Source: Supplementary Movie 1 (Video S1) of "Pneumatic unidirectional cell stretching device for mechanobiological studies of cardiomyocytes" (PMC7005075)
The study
The authors build a vacuum-driven device of transparent silicone (PDMS) that stretches a thin culture membrane along one axis, grow cardiomyocytes derived from human induced pluripotent stem cells on it, and test how the cells can be imaged and analysed there.

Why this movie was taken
It is an example of label-free, video-based motion analysis. A cardiomyocyte on the PDMS device is filmed through the membrane by phase contrast (20x air objective, room temperature, methods state 60 frames per second). There is no fluorescent marker; grey levels are phase contrast only. Top: the cell. Bottom: a trace drawn as time passes, over an axis of 0 to 30 s; it is presumably the motion signal from the Cellvisus software, which uses digital image correlation, but its vertical axis is unlabelled. No scale bar. The cell line, culture day and whether this cell had been stretched are not stated.

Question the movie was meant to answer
Can movement of the cell be followed through the membrane, and what are its timing and pattern?

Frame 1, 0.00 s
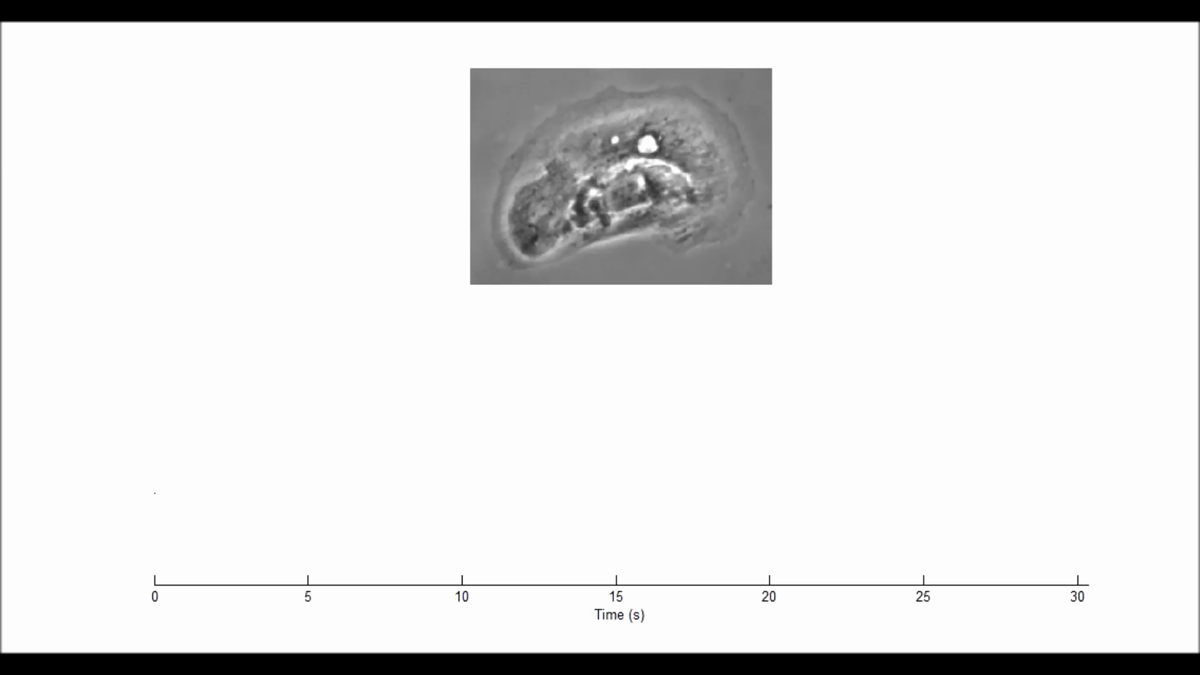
A single cardiomyocyte derived from human induced pluripotent stem cells lies spread on the silicone membrane, with no neighbours in view to pace or pull on it. The cell has flattened a thin lamella around its convex margin, while its opposite edge is smooth and slightly concave, as if held under tension between adhesions at the two ends. The thick, high-contrast middle probably holds the nucleus and crowded organelles; the very bright round bodies could be vacuoles, lipid droplets or attached debris. Short streaks near one end may be fibre bundles, but phase contrast cannot identify sarcomeres.

In such cells generally, spontaneous depolarisation opens L-type calcium channels, the entering calcium triggers further release from the sarcoplasmic reticulum, and calcium binding to troponin lets myosin pull on actin. Pumps and the sodium-calcium exchanger then clear the calcium, and the cell re-lengthens. The cell's own texture serves as the marker here: if the myofibrils shorten, they should drag these granules inward, and image correlation can time that motion, though it reports neither calcium nor force directly.

At this moment the cell is attached and well spread, but the trace is only a starting point, so one frame cannot tell rest from contraction.

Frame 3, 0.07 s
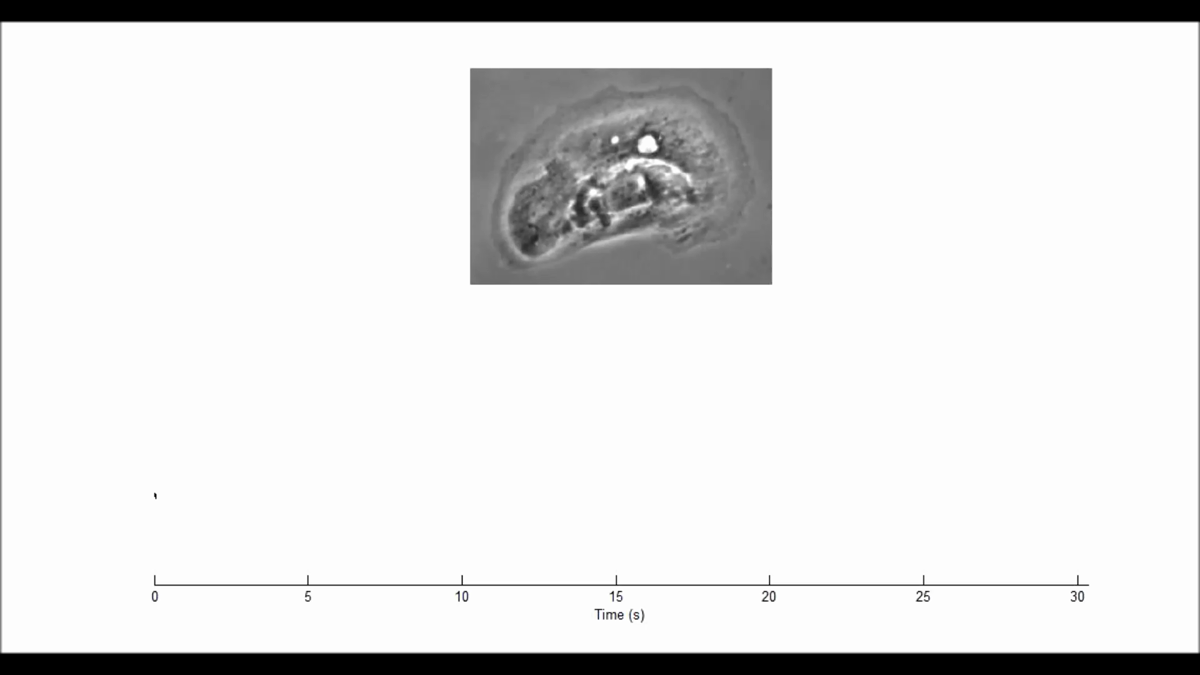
The cardiomyocyte does not visibly shorten or re-lengthen over these 70 ms. The bright round bodies, the granules around the presumed nucleus, the streaks near one end and the outer rim of the lamella all keep their places relative to one another. The trace has dipped very slightly, but with no vertical scale and no earlier baseline, that could be measurement noise, the tail of a relaxation or the first hint of a movement too small to see by eye.

The stillness argues against the cell being in the fast phase of a twitch. In stem-cell-derived cardiomyocytes generally, shortening takes a few hundred milliseconds, often longer at room temperature, so 70 ms of strong cross-bridge cycling would probably have shifted the granules. The cell is therefore most likely between beats, with cytosolic calcium low and its myofibrils relaxed, though a brief pause at peak contraction would look much the same.

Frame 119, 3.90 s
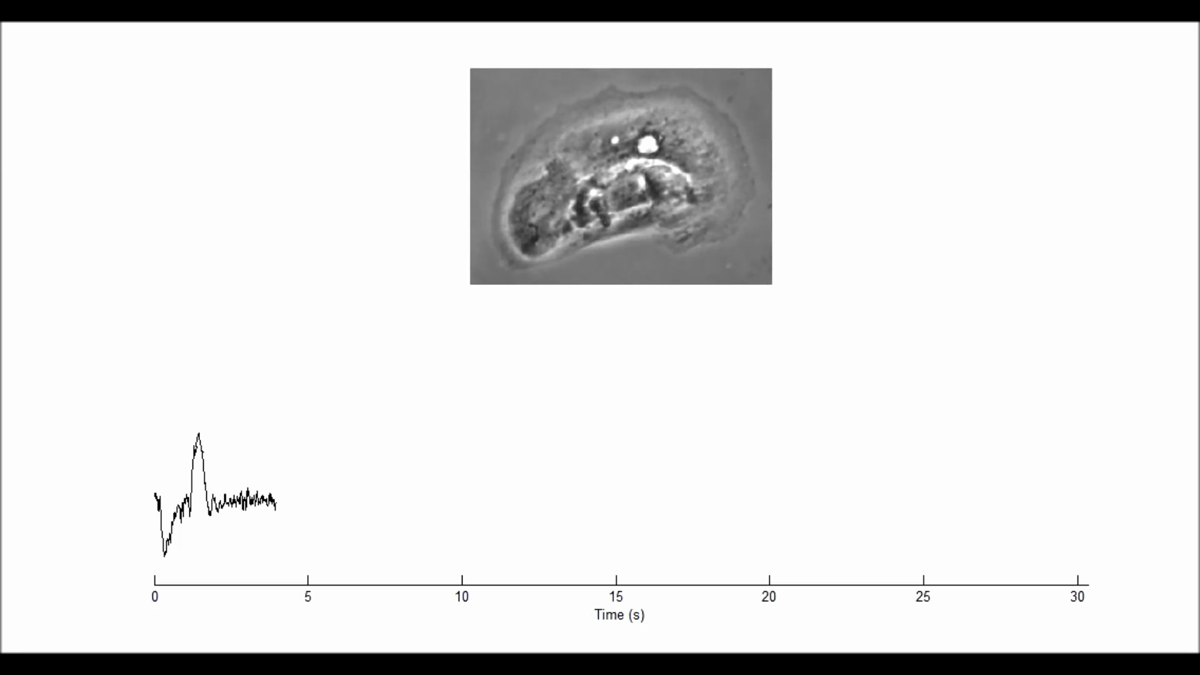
The cardiomyocyte completes one spontaneous beat and then rests. Its motion signal plunges to a trough at about 0.35 s, eases back by roughly 1 s, rises to an opposite peak at about 1.45 s and returns to baseline by about 1.8 s. Read as velocity, as in related image-correlation work where contraction is negative and relaxation positive [PMC3984432], these lobes are shortening, a contracted hold and re-lengthening. The cell's texture agrees: both halves draw towards the junction between the thick middle and the narrow end, stay there until about 1.2 s, then part again.

Relaxation is staggered. The thick middle lets go first and, near 1.6 s, swings about twice as far beyond its resting place as contraction had pulled it the other way, while the narrow end releases about 0.3 s later. Inertia is negligible at this scale, so the middle is probably pulled across by regions that are still shortened, though a change in cell thickness may exaggerate the swing. It settles within about a second, and only small jitter remains, consistent with diastole. No stimulus is visible, and calcium is not measured.

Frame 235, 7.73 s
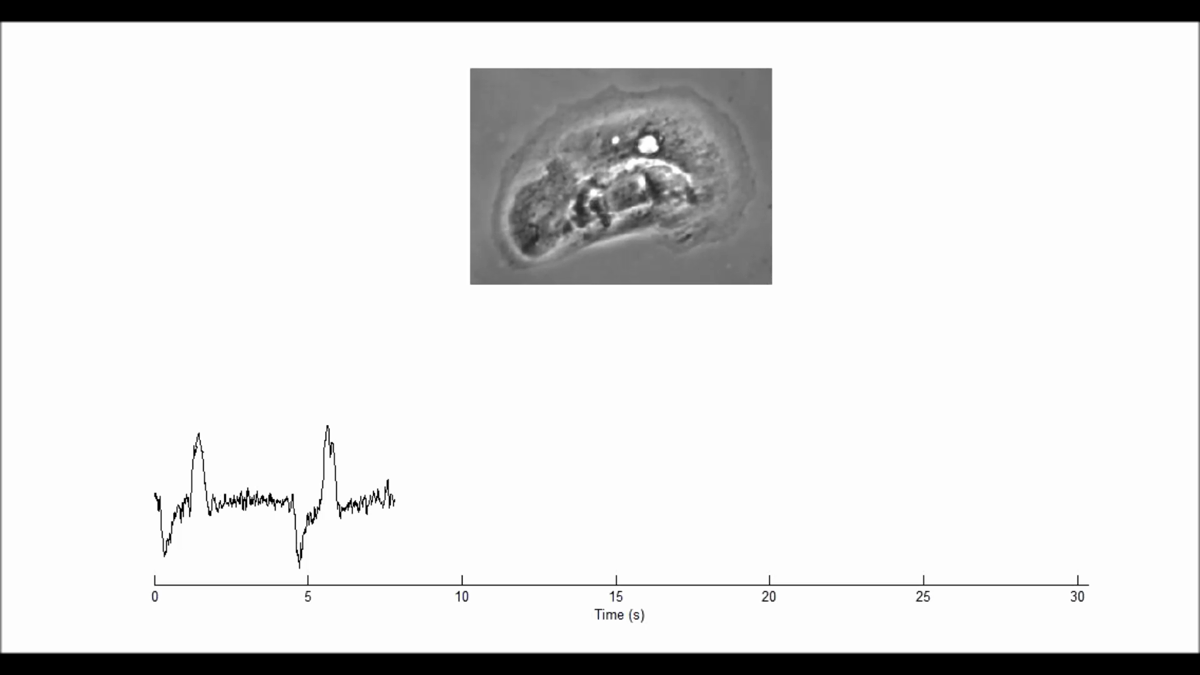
The cardiomyocyte beats a second time, about 4.4 s after the first, or roughly 14 beats per minute. Without visible neighbours to pace it, it is probably self-firing. In such cells generally, pacemaker current and spontaneous calcium release bring the membrane to threshold, and room temperature slows both.

Shortening starts near 4.5 s and is fastest at 4.7 s. At 5.19 s the cell is held short although the signal has nearly recovered, which supports reading the trace as velocity. Within the narrow end, granules near the junction have moved towards the thick middle, but the dark patch near the tip has moved outward and sideways, as if this part shortens along one axis and bulges along another.

Re-lengthening peaks near 5.65 s with a shoulder at 5.8 s. The thick middle recoils first, at about 5.6 s, and the narrow end only at about 5.9 s, so the shoulder probably reflects parts relaxing out of step. The middle again overshoots its resting place near 5.9 s and settles over about a second. The small blip near 7.6 s accompanies no movement of the cell and is probably noise.

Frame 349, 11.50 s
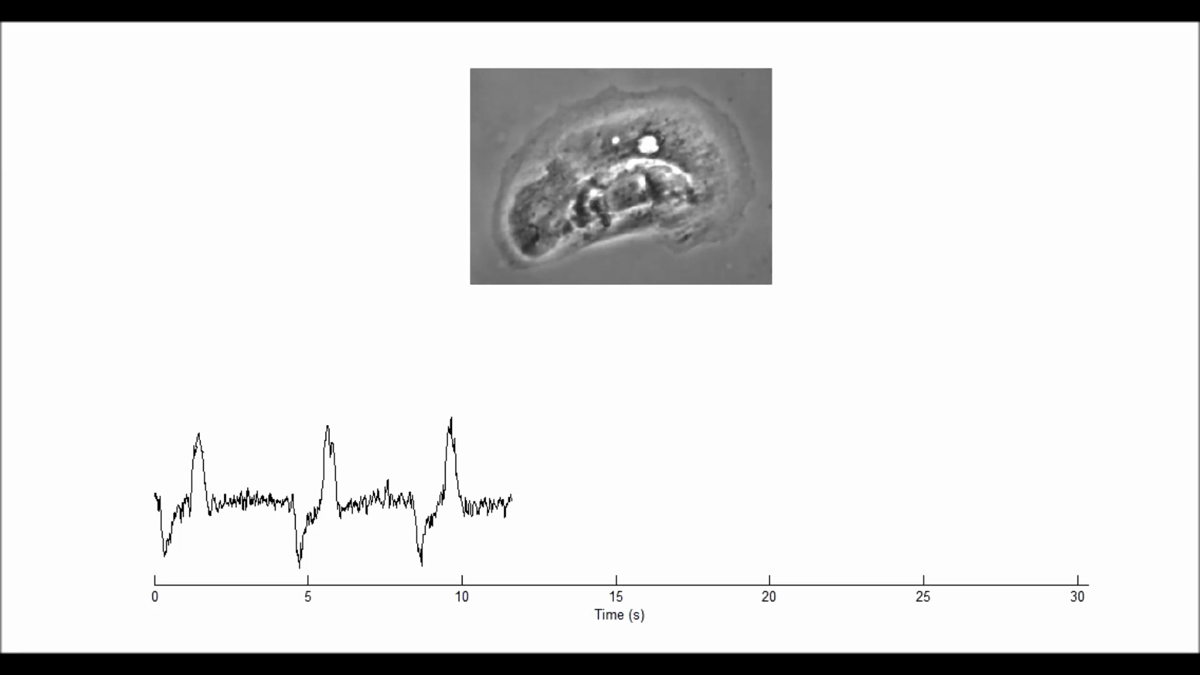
The cardiomyocyte fires a third beat and returns to rest, so its spontaneous rhythm now looks sustained, though not perfectly even. Shortening is fastest near 8.7 s, about 4.0 s after the previous beat, compared with 4.4 s before that. Such drift is common in isolated stem-cell-derived cardiomyocytes, where pacemaker currents and calcium cycling vary from beat to beat, but two intervals cannot show a lasting acceleration.

At 8.99 s the thick middle and the narrow end's inner granules are drawn towards the junction between them while the signal is already recovering, again fitting a slowing, shortened cell. The rim of the far lamella hardly moves, probably because adhesions anchor it.

Re-lengthening peaks near 9.6 s. The thick middle again releases before the narrow end and overshoots near 9.8 s, so at 10.24 s it is still drifting back to rest. The shortening lobe and the distance moved nearly match the second beat's, so the briefer rest did not visibly weaken contraction. The re-lengthening peak on the trace has grown slightly with each beat, but the cell's own landmarks recoil at almost the same speed, so a change in calcium removal or stiffness is not supported.

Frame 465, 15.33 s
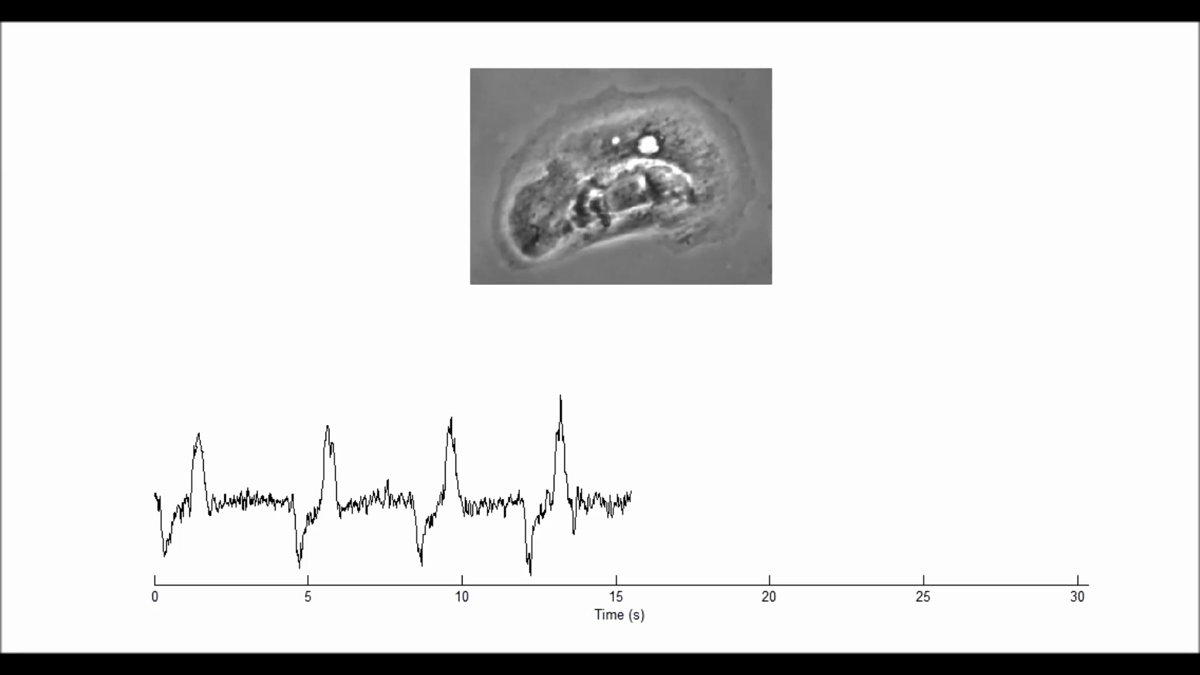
The cardiomyocyte beats a fourth time: fastest shortening comes near 12.2 s, only 3.5 s after the last beat, following intervals of 4.4 and 4.0 s. The rhythm could be drifting faster, perhaps through quicker pacemaker depolarisation or earlier spontaneous calcium release, but three intervals are too few to separate a trend from ordinary variability. The time from fastest shortening to fastest re-lengthening stays near 1 s, so the gain comes mainly from a shorter rest.

At 12.79 s the cell is held short. Its concave edge has moved inward and brightened, probably as that edge tightens and thickens, while the streaks near the far end hardly shift. Both trace lobes are the largest yet, but landmarks in the cell move about as far as before, so a stronger contraction is not shown.

Re-lengthening peaks near 13.2 s, and by 13.33 s the thick middle has swung past its resting place. At 13.41 s the narrow end is still returning. The brief reversal on the trace near 13.6 s falls as the middle swings back, while the bare membrane beside the cell stays still. It is therefore more likely the end of an uneven relaxation than a second contraction or a nudge to the membrane. The cell then rests quietly.

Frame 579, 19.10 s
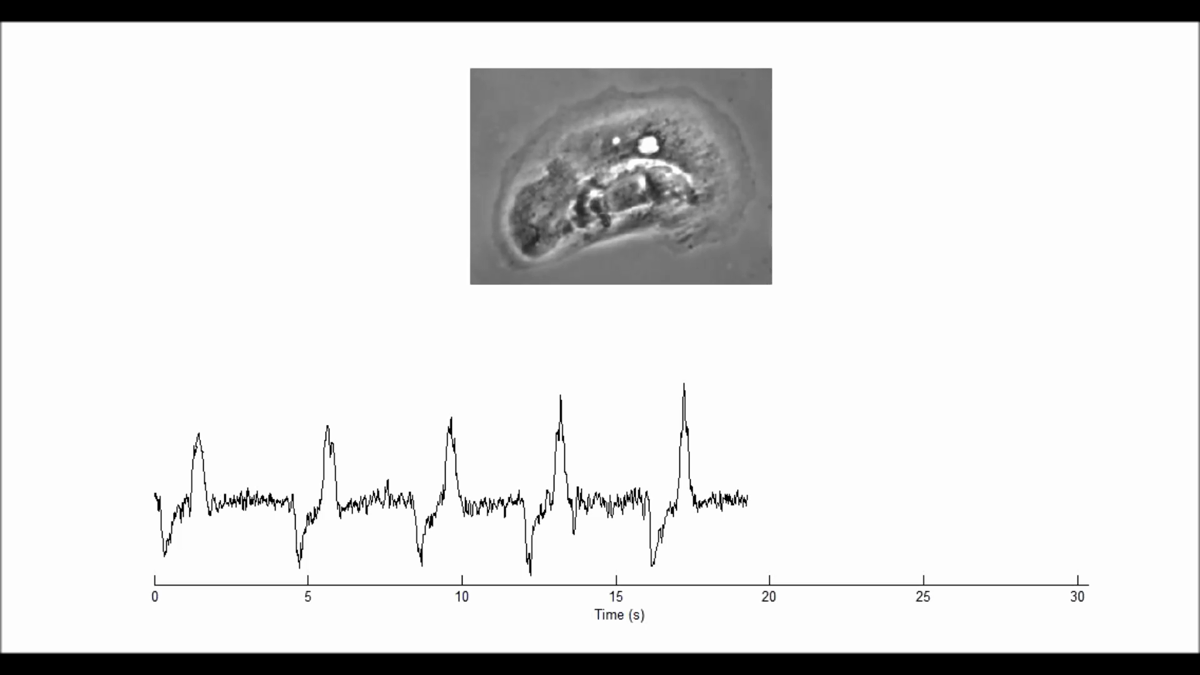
The cardiomyocyte fires a fifth beat and settles, but the apparent speeding-up does not continue. Fastest shortening comes near 16.2 s, 4.0 s after the last beat, so intervals of 4.4, 4.0, 3.5 and 4.0 s fit beat-to-beat pacemaker variability better than a progressive drift.

Around 16.6 s the cell is held short, with its two halves drawn towards the junction between them and its concave edge brighter. Re-lengthening peaks near 17.2 s. That peak is the tallest of five and narrower than the first, yet the thick middle recoils at about the same speed as in the fourth beat. The taller peak may therefore reflect how motion adds up across the cell rather than faster calcium clearance.

The middle overshoots near 17.4 s and swings back by about 17.7 s, much as in the fourth beat, although the trace shows no reversal this time. The swing is thus a regular part of this cell's relaxation, and the summed signal reveals it only sometimes. By 17.84 s the texture is close to its resting state.

A small dark granule now lies clear of the streaks, closer to the cell's margin. It could be a transported vesicle or a particle on the surface.

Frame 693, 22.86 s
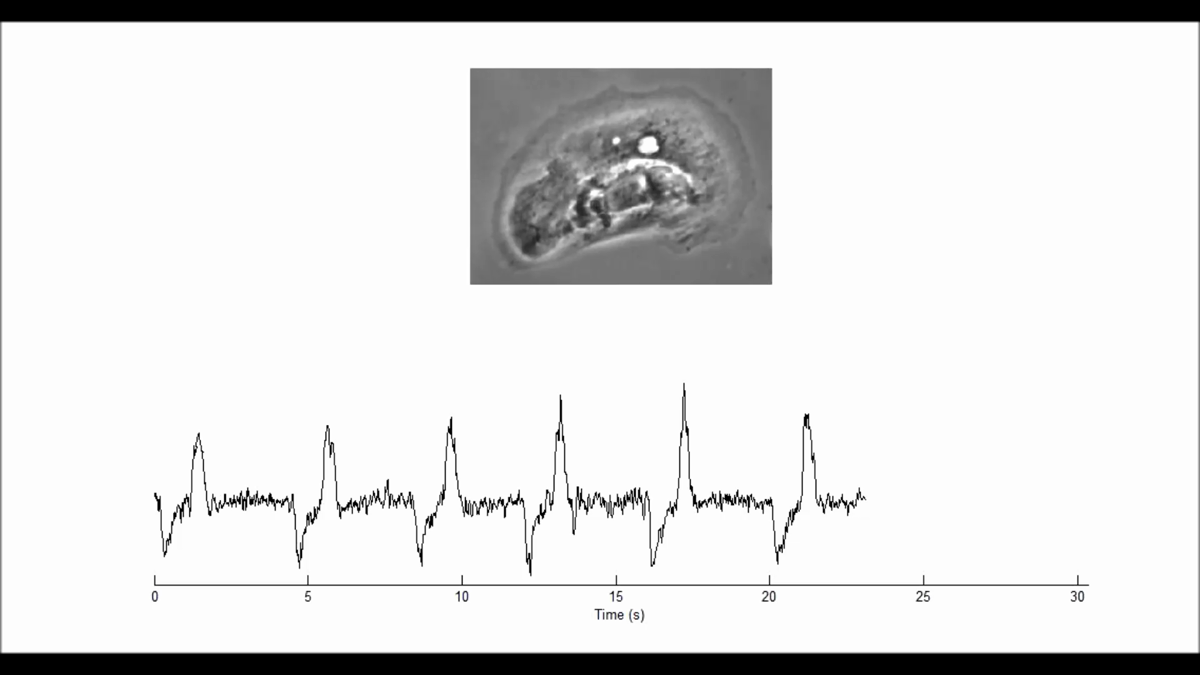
The cardiomyocyte fires a sixth beat and returns to rest, holding the pace of the previous one. Fastest shortening comes near 20.3 s on the trace, about 4.0 to 4.1 s after the last, which again favours a fluctuating pacemaker over steady acceleration.

Shortening is about as fast as before. On the trace, re-lengthening near 21.2 s is lower and broader, with a blunt top and a falling shoulder like the second beat's, but the thick middle recoils as fast as in the fifth beat and overshoots slightly further, near 21.4 s. The run of ever-taller peaks has therefore ended without a matching slowing of the cell, so neither the rise nor the fall is good evidence for a change in calcium removal or recoil.

At the peak of the signal the thick middle is already recoiling, while the narrow end's inner granules are still drawn towards it. The narrow end releases about 0.3 s after the middle, so the blunt top probably reflects two regions relaxing in turn. The middle drifts back during the next half second to second, and the cell then stays quiet, with no after-contraction.

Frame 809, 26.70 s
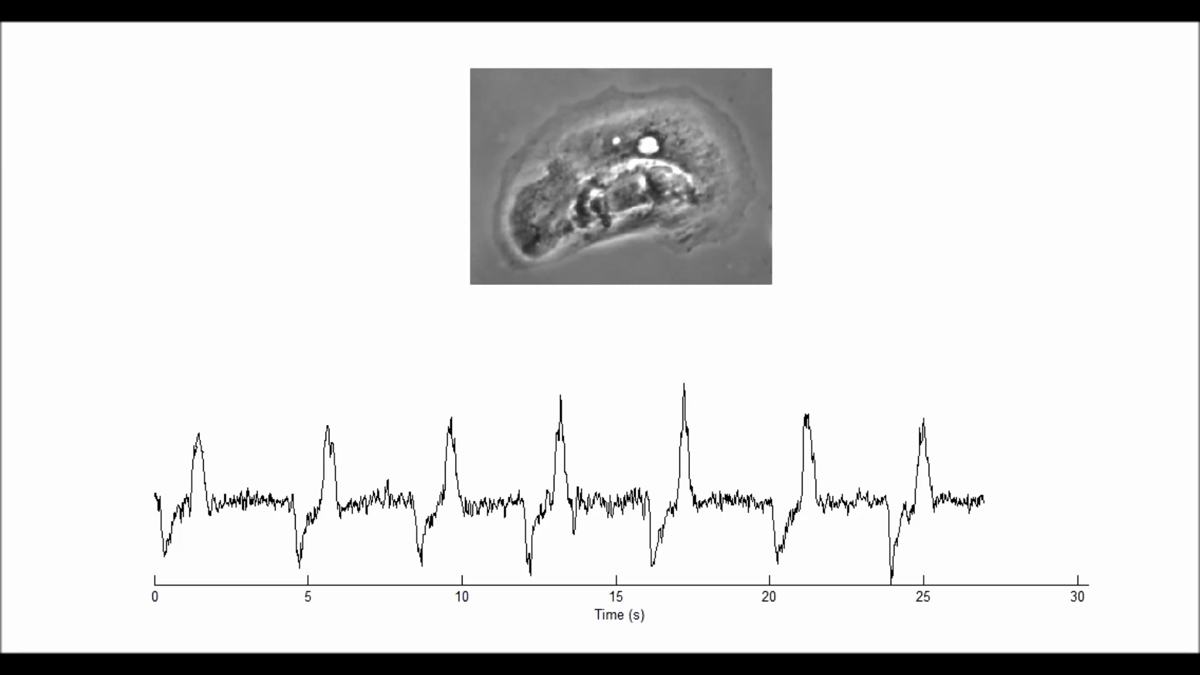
The cardiomyocyte fires a seventh beat and relaxes, with a shorter wait than before the last two: fastest shortening comes near 24.0 s on the trace, about 3.7 s after the sixth. The seven beats now average roughly 15 per minute and still fit a self-firing pacemaker that wanders around 4 s rather than steadily accelerating.

This shortening lobe is the deepest so far but narrow, and the thick middle moves in faster but no further than in the sixth beat. The two deepest lobes, in beats four and seven, follow the two shortest intervals. Residual calcium or fuller store loading could strengthen early contraction after a brief rest, but the difference is small.

As the signal returns to baseline, the thick middle and the narrow end's inner granules stay drawn together, again indicating a contracted hold. Re-lengthening peaks near 25.0 s, keeping the usual 1 s delay, and is here barely faster than shortening. The thick middle's overshoot, near 25.1 s, is the smallest so far, about half its usual size, so the regions probably let go more evenly or pull on it less. The texture is then restored, and no after-contraction follows.

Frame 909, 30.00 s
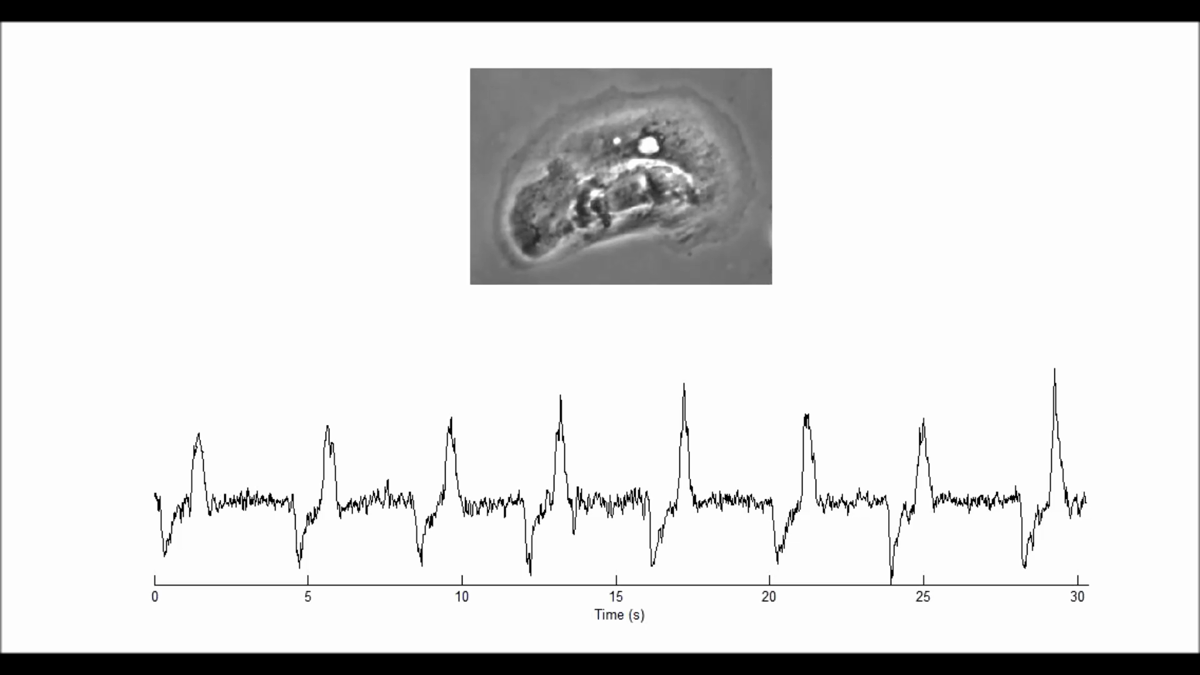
The cardiomyocyte fires an eighth beat after a longer wait: fastest shortening comes near 28.3 s on the trace, about 4.3 s after the seventh. Seven intervals of 3.5 to 4.4 s average about 4 s, or 15 beats per minute, as expected of a self-firing pacemaker that fluctuates without lasting acceleration.

The trace gives this beat the tallest, narrowest re-lengthening peak, near 29.3 s. The thick middle also recoils faster than in any other beat, but only by roughly a tenth over most of them, so the trace probably exaggerates the difference. Tall peaks have now followed short, middling and long intervals, so rest length alone does not explain them.

The two halves stay drawn together until recoil. The middle again releases first and overshoots near 29.5 s, as far as in the sixth beat, and the slight undershoot on the trace falls as it swings back. At 30.00 s it is still settling. The small dark granule has meanwhile reached the cell's margin beyond the streaks. Earlier rests recovered the same texture apart from a slow drift shared with the background, so the cell's motion can be timed through the membrane, though force and calcium remain unmeasured.

